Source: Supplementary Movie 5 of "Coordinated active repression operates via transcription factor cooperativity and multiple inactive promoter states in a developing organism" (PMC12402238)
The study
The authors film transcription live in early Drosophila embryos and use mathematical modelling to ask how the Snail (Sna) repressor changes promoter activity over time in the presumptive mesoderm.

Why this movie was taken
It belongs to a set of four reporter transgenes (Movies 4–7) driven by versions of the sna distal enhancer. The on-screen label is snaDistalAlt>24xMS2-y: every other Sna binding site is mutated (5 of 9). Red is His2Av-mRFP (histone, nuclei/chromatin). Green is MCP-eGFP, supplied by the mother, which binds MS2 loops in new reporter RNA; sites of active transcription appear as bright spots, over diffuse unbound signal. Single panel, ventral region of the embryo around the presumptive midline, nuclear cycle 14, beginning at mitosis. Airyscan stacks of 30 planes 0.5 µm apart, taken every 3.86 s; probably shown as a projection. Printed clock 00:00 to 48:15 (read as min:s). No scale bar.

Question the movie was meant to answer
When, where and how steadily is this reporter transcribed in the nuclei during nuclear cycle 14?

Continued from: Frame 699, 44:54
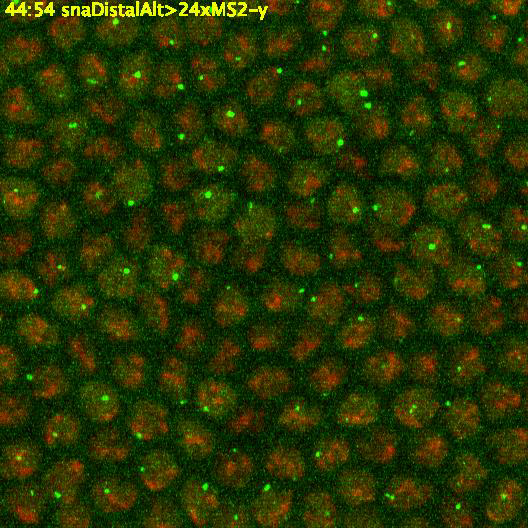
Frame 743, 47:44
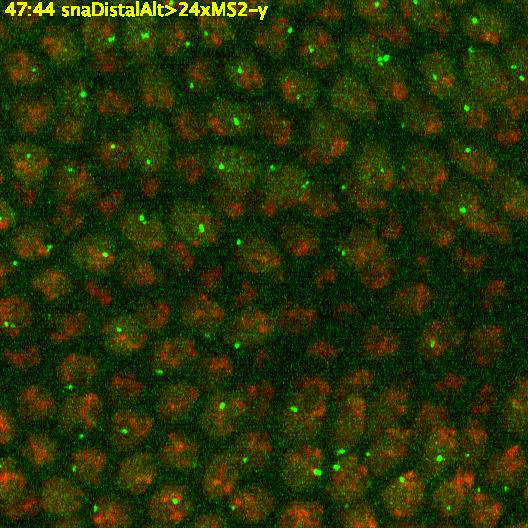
The mesodermal epithelium is probably starting ventral furrow formation. Along a band through the middle, strongest on the right, nuclei shrink to small, dim His2Av patches while neighbours below it crowd together. Nuclei on both sides drift the same way, but those below have travelled faster throughout this interval, at about half a nuclear spacing per minute, so the two flanks are converging. In other work, Twist and Sna promote apical actomyosin constriction here, and nuclei shift basally as cells lengthen; cell outlines are unlabelled, and no sharp cleft is seen yet.

MCP spots are now sparse in the band: fewer than one in five of the small, dim nuclei shows one. Their loci may simply have left the imaged depth, so this is not clean evidence of repression. Where nuclei remain broad, about four in five still carry a spot, though individual loci keep changing: one left-side locus stays on throughout, one nearby brightens and then weakens, and another fades by 47:44. The reporter therefore remains active wherever it can still be seen well, and partial Sna binding has not silenced it.

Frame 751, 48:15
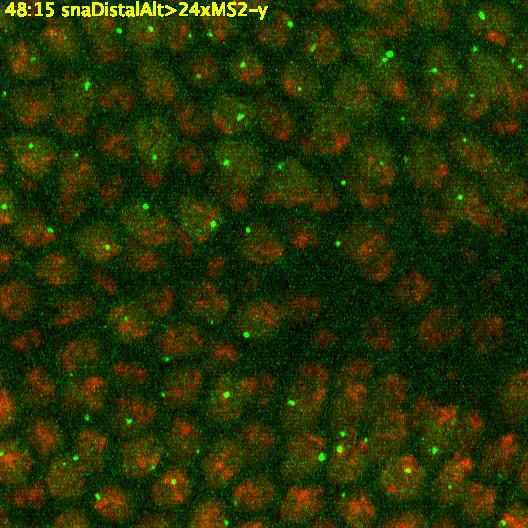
The mesodermal epithelium is continuing its probable early furrow formation. In the right-hand part of the middle band, several His2Av patches that were already small have nearly vanished within 31 s, leaving a wider nucleus-free strip. Those nuclei have probably moved basally out of the imaged depth as their cells lengthen. Both flanks still drift the same way, and the rearmost nuclei below the band travel fastest, about twice the speed of the far flank, and crowd up behind its edge. No cleft is visible.

Reporter loci still change individually. On the left, one locus fades out by 48:07 while its nucleus stays broad, probably too fast for run-off alone, so movement out of depth may contribute. A nearby locus gains a weak MCP spot from 47:51 and keeps it. A broad nucleus within the band also loses its spot.

Transcription thus restarted asynchronously, plateaued through exchange between loci, then became visible in fewer nuclei. About four in five of the broad nuclei still carry a spot, while small, dim ones rarely do, so the late fall probably owes more to nuclear displacement than to repression or waning activators, though this movie alone cannot exclude either.

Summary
In the presumptive mesoderm, activators such as Dorsal and Twist are known to drive the sna enhancer, while Sna feeds back on it, probably differently through each enhancer (PMC12135202). The promoter restarts after each mitosis. Sister chromosomes separated in a wave from 00:00 to about 00:54, and nuclei re-formed by 01:24–01:40, swelled, and were carried back by a recoil-like movement between about 02:03 and 03:20. Chromatin was transcriptionally silent until the first faint MCP spots at about 04:37. Loci then joined one by one, sooner in a lengthwise band: nearly half of nuclei were active by 07:43, two-thirds or more by 13:46 and the large majority by 18:23, peaking near nine in ten at 25–28 minutes. Until about 40:00 total output stayed roughly steady while loci switched on and off, and locally quiet patches recovered. His2Av became coarsely mottled, probably as heterochromatin matured. Nuclei became unequal in width from about 36:00. After 40:00 active loci became fewer, mostly where nuclei narrowed; from about 43:45 the flanks converged, and by 47:44 nuclei along a middle band were shrinking from view, probably starting ventral furrow formation. Some loci were still active at 48:15.

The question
The movie answers this partly. When: transcription is absent through 04:07, begins before 05:00, is widespread by 18:23, and its visible extent declines after about 40:00. Where: early activity favours a band through the middle, the same nuclei that later lie in or beside the furrow region; the margins fill by about 16–18 minutes, and by 48:15 spots are sparse in the band. How steadily: total output holds a plateau, but individual loci differ. Of 124 tracked nuclei, 50 stayed on from 18 to 38 minutes, while others paused, for about a minute at the median and rarely over 3.5 minutes. The display clips bright spots, so loading rates cannot be read. Broad nuclei remained about four-fifths active to the end, so nuclear displacement probably explains much of the late decline. Single sister movies with all nine Sna sites intact or all mutated show similar plateaus, roughly 80–90% of nuclei active, and also lose spots before furrowing. The share of active nuclei thus shows no clear effect of the mutations, though one embryo each cannot exclude one on intensity or timing.

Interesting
1. Dense His2Av patches at 48:15 lie on the side of the nucleus facing the middle band, on both of its sides. Near one edge they had lain on the outer side at 39:53, so the orientation reversed as the flanks converged. Pericentromeric chromatin is known to sit apically at this stage, so nuclei are probably tilting with their cells. I am fairly sure of the pattern but less sure of the cause. Imaging membranes and a centromere marker in three dimensions would test this.

2. Narrow, dim nuclei were interspersed with broad ones from about 36:00–40:00, well before the band emptied. Cells may therefore begin constricting individually before acting together; in other embryos the slow phase of furrowing starts with scattered single constrictions (PMC8284804). I am sure of the unevenness; its cause is a guess. Labelled myosin and membranes, with nuclear depth tracking, would test it.

3. Neighbours sharing cytoplasm began transcribing several minutes apart, the middle half of nuclei between about 6.0 and 11.5 minutes, although their divisions differed by only tens of seconds. Position explains a little, since the middle band led by about two minutes, but chance activation at each promoter probably dominates. I am fairly confident, though weak spots may be missed. Comparing sister-nucleus onset times, or two differently tagged alleles in one nucleus, would separate local chance from shared inputs.

